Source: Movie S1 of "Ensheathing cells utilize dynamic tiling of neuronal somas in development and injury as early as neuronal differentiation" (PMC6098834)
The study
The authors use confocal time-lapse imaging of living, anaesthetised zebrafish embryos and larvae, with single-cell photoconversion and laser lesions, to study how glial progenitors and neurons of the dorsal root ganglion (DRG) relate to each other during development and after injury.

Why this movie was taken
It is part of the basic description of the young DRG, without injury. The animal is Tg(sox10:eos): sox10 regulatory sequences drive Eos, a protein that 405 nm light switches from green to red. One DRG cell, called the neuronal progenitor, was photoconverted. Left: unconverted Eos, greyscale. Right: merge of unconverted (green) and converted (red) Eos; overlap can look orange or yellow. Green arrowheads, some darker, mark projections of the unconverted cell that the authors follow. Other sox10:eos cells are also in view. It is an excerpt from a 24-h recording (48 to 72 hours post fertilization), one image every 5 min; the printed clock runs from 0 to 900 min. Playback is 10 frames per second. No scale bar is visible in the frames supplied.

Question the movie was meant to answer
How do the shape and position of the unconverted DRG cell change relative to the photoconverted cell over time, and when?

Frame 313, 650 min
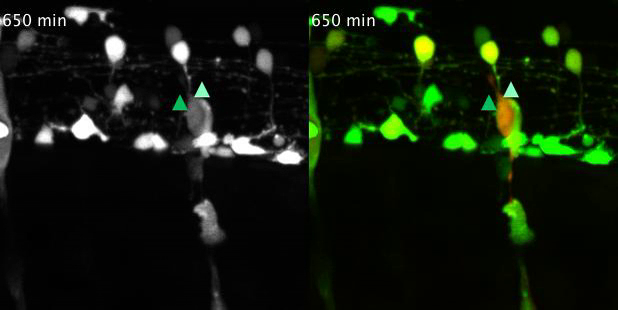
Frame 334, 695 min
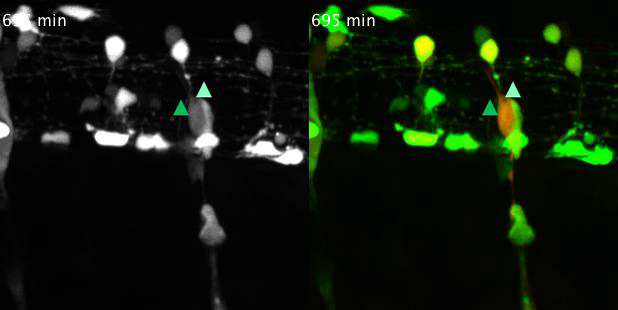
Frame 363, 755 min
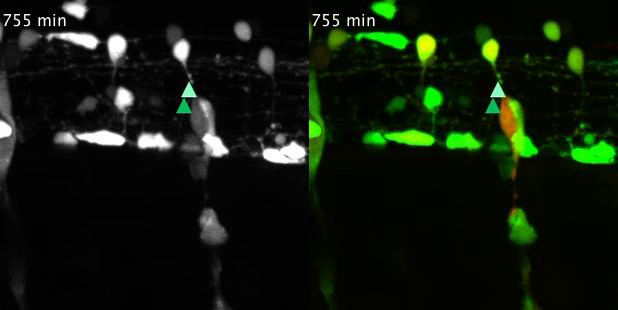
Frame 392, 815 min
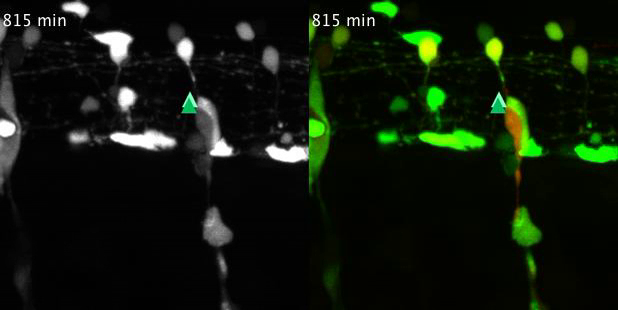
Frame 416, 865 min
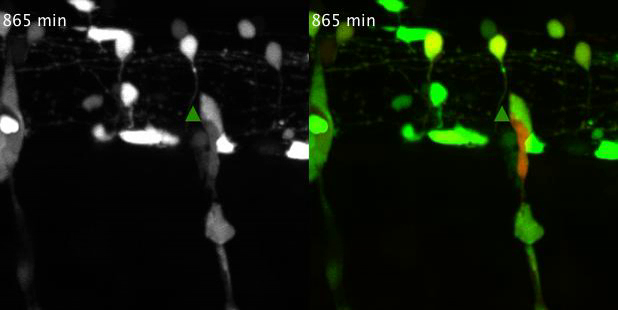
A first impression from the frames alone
A converted swelling forms in the ventral process before the soma flows into it. The frames show converted Eos beading below the junction by about 640-650 min. A discrete bead is still there around 795-820 min, larger by 845 min, and merged with the descending soma into a two-lobed column by 865 min. In migrating neurons elsewhere, a dilation of the leading process precedes nuclear translocation. A DRG neuron using a similar two-step movement into its own axon would be unexpected. It is not certain that the early and late beads are the same structure. A passive alternative is cytoplasm squeezed out by the cell above, or axonal cargo.

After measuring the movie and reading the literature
A swelling below the cell, later filled
In one living fish, one marked sensory-ganglion cell formed a swelling in its downward process that stayed in place for about three hours before the cell's own body flowed into it, but nine other beads on the same process were never filled.

First, what limits the claim. This is one cell in one fish. The tests that would show a two-step movement, namely whether the nucleus and centrosome enter the swelling and in what order, cannot be run because nothing marks them. The count of beads went against a special role: of ten that lasted at least 15 min on the ventral process, one was later filled by the soma. Two earlier beads sat at nearly the same height and vanished. The soma was also already sinking slowly, so the swelling precedes fast descent, not all descent.

What is seen is still clear. The movie follows a photoconverted cell in an uninjured zebrafish dorsal root ganglion while a neighbour wraps it. A faint bead is present from about 595 min; around 640 min it becomes bright, at about 2.7 times the earlier level, and is joined to the soma by a thin neck. For the next three hours it drifts less than 1 pixel per hour by either of two landmarks, and its colour matches the soma. This removes the first reader's doubt that the early and late beads differ, and makes travelling cargo unlikely. The cell's dorsal process fades around 705-735 min. Fast descent starts around 770 min, the swelling enlarges from about 820 min, and the neck fills by 840-860 min. Between 805 and 865 min soma signal is lost and appears in the neck and swelling with the total roughly unchanged; over longer periods the total falls. Tissue also deforms at 760-805 min, so part of the apparent speed is not the cell's own.

The cause is untested. The most economical reading is that the neighbour's advance displaces and narrows the soma, and its content drains into one varicosity of a process already there. An active mechanism like that of cortical migrating neurons, the nearest known case (PMC5532600), shares the order but has repeated cycles and a visible nucleus. Motor neurons can slip along their axons when restraint is lost (PMC2131750). It is also possible that this cell is a progenitor leaving the ganglion.

No other movie repeats it: 0 of 3, with only Movie S2 having a converted cell, whose soma stays put. All eight figures of the source paper were opened. They show soma shape changes and shifts, and Fig. 1d stops at 400 min; none shows this event. What is left as new is a single well-measured sequence in a cell type where no precedent was found.

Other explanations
(a) Active two-step movement like cortical migrating neurons: about 18%. For: order, stable site, later filling. Against: 1 of 10 beads filled, one cycle, a ~2 h wait, no forward step of the swelling, slow sinking already under way, no nucleus, centrosome or myosin marker.
(b) Progenitor leaving along the nerve, not a settled neuron: about 15%, concerns identity and is compatible with the others. For: dorsal process lost at 705-735 min, final spindle on the nerve, no ngn1 reporter here. Against: thin dorsal and ventral processes; the authors call it a neuronal progenitor.
(c) Incidental varicosity (health, anaesthesia, phototoxicity) that happened to lie in the soma's path: about 15%. For: 10 tracked beads, two earlier ones at the same height. Against: only this one is so bright and long-lived; the cell does not fragment by 900 min.
(d) Axonal cargo: under 5% for the main bead (under 1 px/h drift with either landmark); possible for brief beads.
(e) Drift, focus, saturation or bleed-through as a full explanation: under 5%. Two landmarks and colour ratio argue against it, but stage and tissue shifts at 760-840 min and the projected view affect the apparent speed and shape.
Estimates overlap and are judgements.

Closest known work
PMC5532600 (opened, passages): nearest. Review: in migrating cortical neurons a dilation of the proximal leading process forms, then the nucleus elongates into it. Same: order and place. Differs: mammalian cortex, repeated cycles, nucleus shown. Left as new: the same visible order, once, in one zebrafish DRG cell, without nuclear evidence.
PMC2131750 (opened, passages): motor neuron somata translocate along their own axons into the ventral root when boundary cap restraint is lost. Differs: chick/mouse motor neurons, perturbed; no swelling in the passages read.
PMC6039180 (opened, passages): zebrafish crest-derived neurons migrate away from a contacted target; no swelling found.
PMC6098834 (source, opened): soma shape change and shift, not this swelling.
Not opened (openings only): PMC11790904, PMC3062553, PMC5561127, PMC6362287.

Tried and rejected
Unregistered tracking was confounded by drift. The first soma-top trace was clipped by its window and is replaced (a check by). My earlier statement that the bead precedes any measurable descent is withdrawn: slow sinking was already present. 'Conserved label' is kept only for 805-865 min. Bleed-through rejected by colour ratio; transport of the main bead rejected by two landmarks. Steady bead growth: not found. Tests that cannot be run here: nucleus, centrosome or myosin position, ngn1 identity, repeats in other animals. Searches found no DRG precedent in titles and abstracts, which is not proof of absence.

